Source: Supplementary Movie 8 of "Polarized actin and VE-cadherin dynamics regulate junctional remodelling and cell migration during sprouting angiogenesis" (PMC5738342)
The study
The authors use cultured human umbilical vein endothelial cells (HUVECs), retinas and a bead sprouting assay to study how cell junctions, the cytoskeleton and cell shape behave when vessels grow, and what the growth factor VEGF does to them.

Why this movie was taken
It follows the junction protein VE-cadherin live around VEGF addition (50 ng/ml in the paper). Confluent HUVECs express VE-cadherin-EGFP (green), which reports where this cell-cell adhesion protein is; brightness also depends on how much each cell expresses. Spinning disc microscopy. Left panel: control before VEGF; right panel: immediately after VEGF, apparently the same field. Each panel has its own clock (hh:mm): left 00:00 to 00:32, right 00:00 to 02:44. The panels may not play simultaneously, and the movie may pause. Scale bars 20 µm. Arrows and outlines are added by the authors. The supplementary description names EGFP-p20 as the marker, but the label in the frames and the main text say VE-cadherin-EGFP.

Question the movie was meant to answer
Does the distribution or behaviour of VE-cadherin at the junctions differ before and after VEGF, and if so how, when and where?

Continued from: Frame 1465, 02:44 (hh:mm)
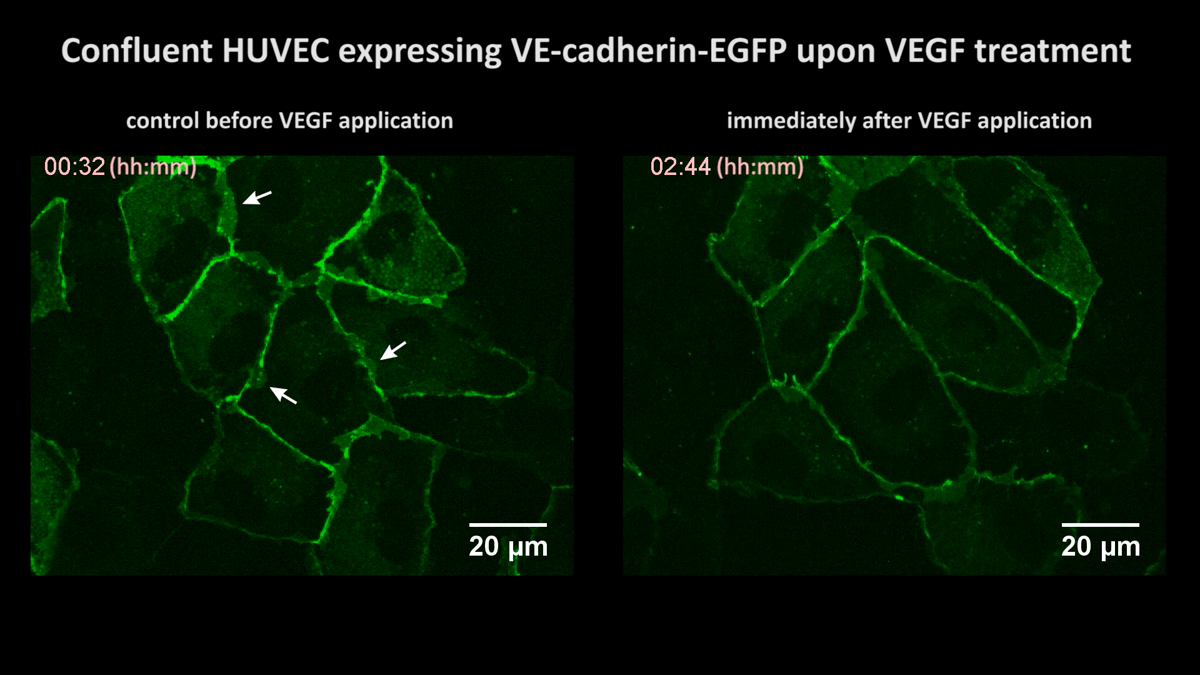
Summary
These endothelial cells stay joined through VE-cadherin while each border cycles between forms: narrow lines, faint sheets where membranes probably overlap, and spikes or fingers. Lamellipodia probably make the sheets, and VE-cadherin probably clusters as they withdraw; actin is not labelled. Before VEGF (00:00 to 00:32), the cells already make serrated borders, a finger and sheets, one of about 100 µm².

After VEGF, little changes in the first minute. Several borders remodel by 00:11, and branching along borders rises to a peak at about 00:24 to 00:34, then returns to the control level after two hours. One finger on the upper-right cell sheds puncta at about 00:45 and 00:57. Broad sheets coexist at 01:09, then several resolve by 01:17. From about 01:10 the upper-right cell retreats from its dim neighbour, a loop opens beside it from 01:12, and from 01:47 it loses most of its contact with the elongated cell. The upper bridge between them breaks at about 02:30 to 02:33, though a faint link remains at 02:44.

VE-cadherin is redistributed locally, not lost across the monolayer. Two vertices briefly lack VE-cadherin over 2 to 3 µm (00:37 to 00:41, 02:04 to 02:07) and then reseal.

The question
Partly. VE-cadherin behaves differently for a time after VEGF in this field. Borders carry about 25 to 55% more branches per length at 00:24 to 00:34 than in the control, fingers lengthen, one fragments, and several sheets coexist at 01:09. Sheet size does not separate the conditions: the largest control plaque matches the largest single plaque measured at the central cell's lower border after VEGF. A late shift of sheets toward vertices and cell ends is only a hint, because the upper-left cell's side carries a broad sheet at 01:55 and 02:44.

The movie does not prove that VEGF is the cause. The control is five times shorter, there is one field with no parallel untreated cells, and similar cycling precedes VEGF. In the same study's ROCK-inhibitor movie, untreated HUVECs also show fingers, and they lengthen when ROCK is blocked, so fingers need neither VEGF nor strong tension. Mosaic expression and focus drift prevent brightness from measuring cadherin amount. The reporter itself adds VE-cadherin, and the study's supplement reports that strong overexpression blocks VEGF-induced elongation.

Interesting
Neighbour exchange. The upper-right and elongated cells share a long border at 00:00, but at 02:44 a dark wedge separates most of it. The dim neighbour may have moved between them without opening the sheet. I am fairly sure of the contact loss, but not of the intercalation. A membrane dye in all cells, plus a permeability tracer, would separate this from a gap.

Detached VE-cadherin. Two puncta leave the upper-right cell's finger and stay near the dim neighbour for over an hour. The outer one breaks up at about 01:57; the inner one meets the upper-right cell's advancing edge by 02:05 and is then lost to view. HUVECs can pull whole VE-cadherin from a neighbour by actomyosin-dependent trans-endocytosis (PMC3946293). Confidence is high for detachment and low for uptake. Mixing cells with two cadherin tags, one acid-resistant, and adding blebbistatin would test it.

Local sheet timing. The upper-left cell's sheet narrows, reforms by 01:34, narrows and broadens again while other borders do the reverse. In other work, low local VE-cadherin triggers each lamellipodium (PMC7815704). The cycling is clear; the trigger here is a guess. Imaging actin with VE-cadherin, using Arp2/3 inhibitors, would test it.

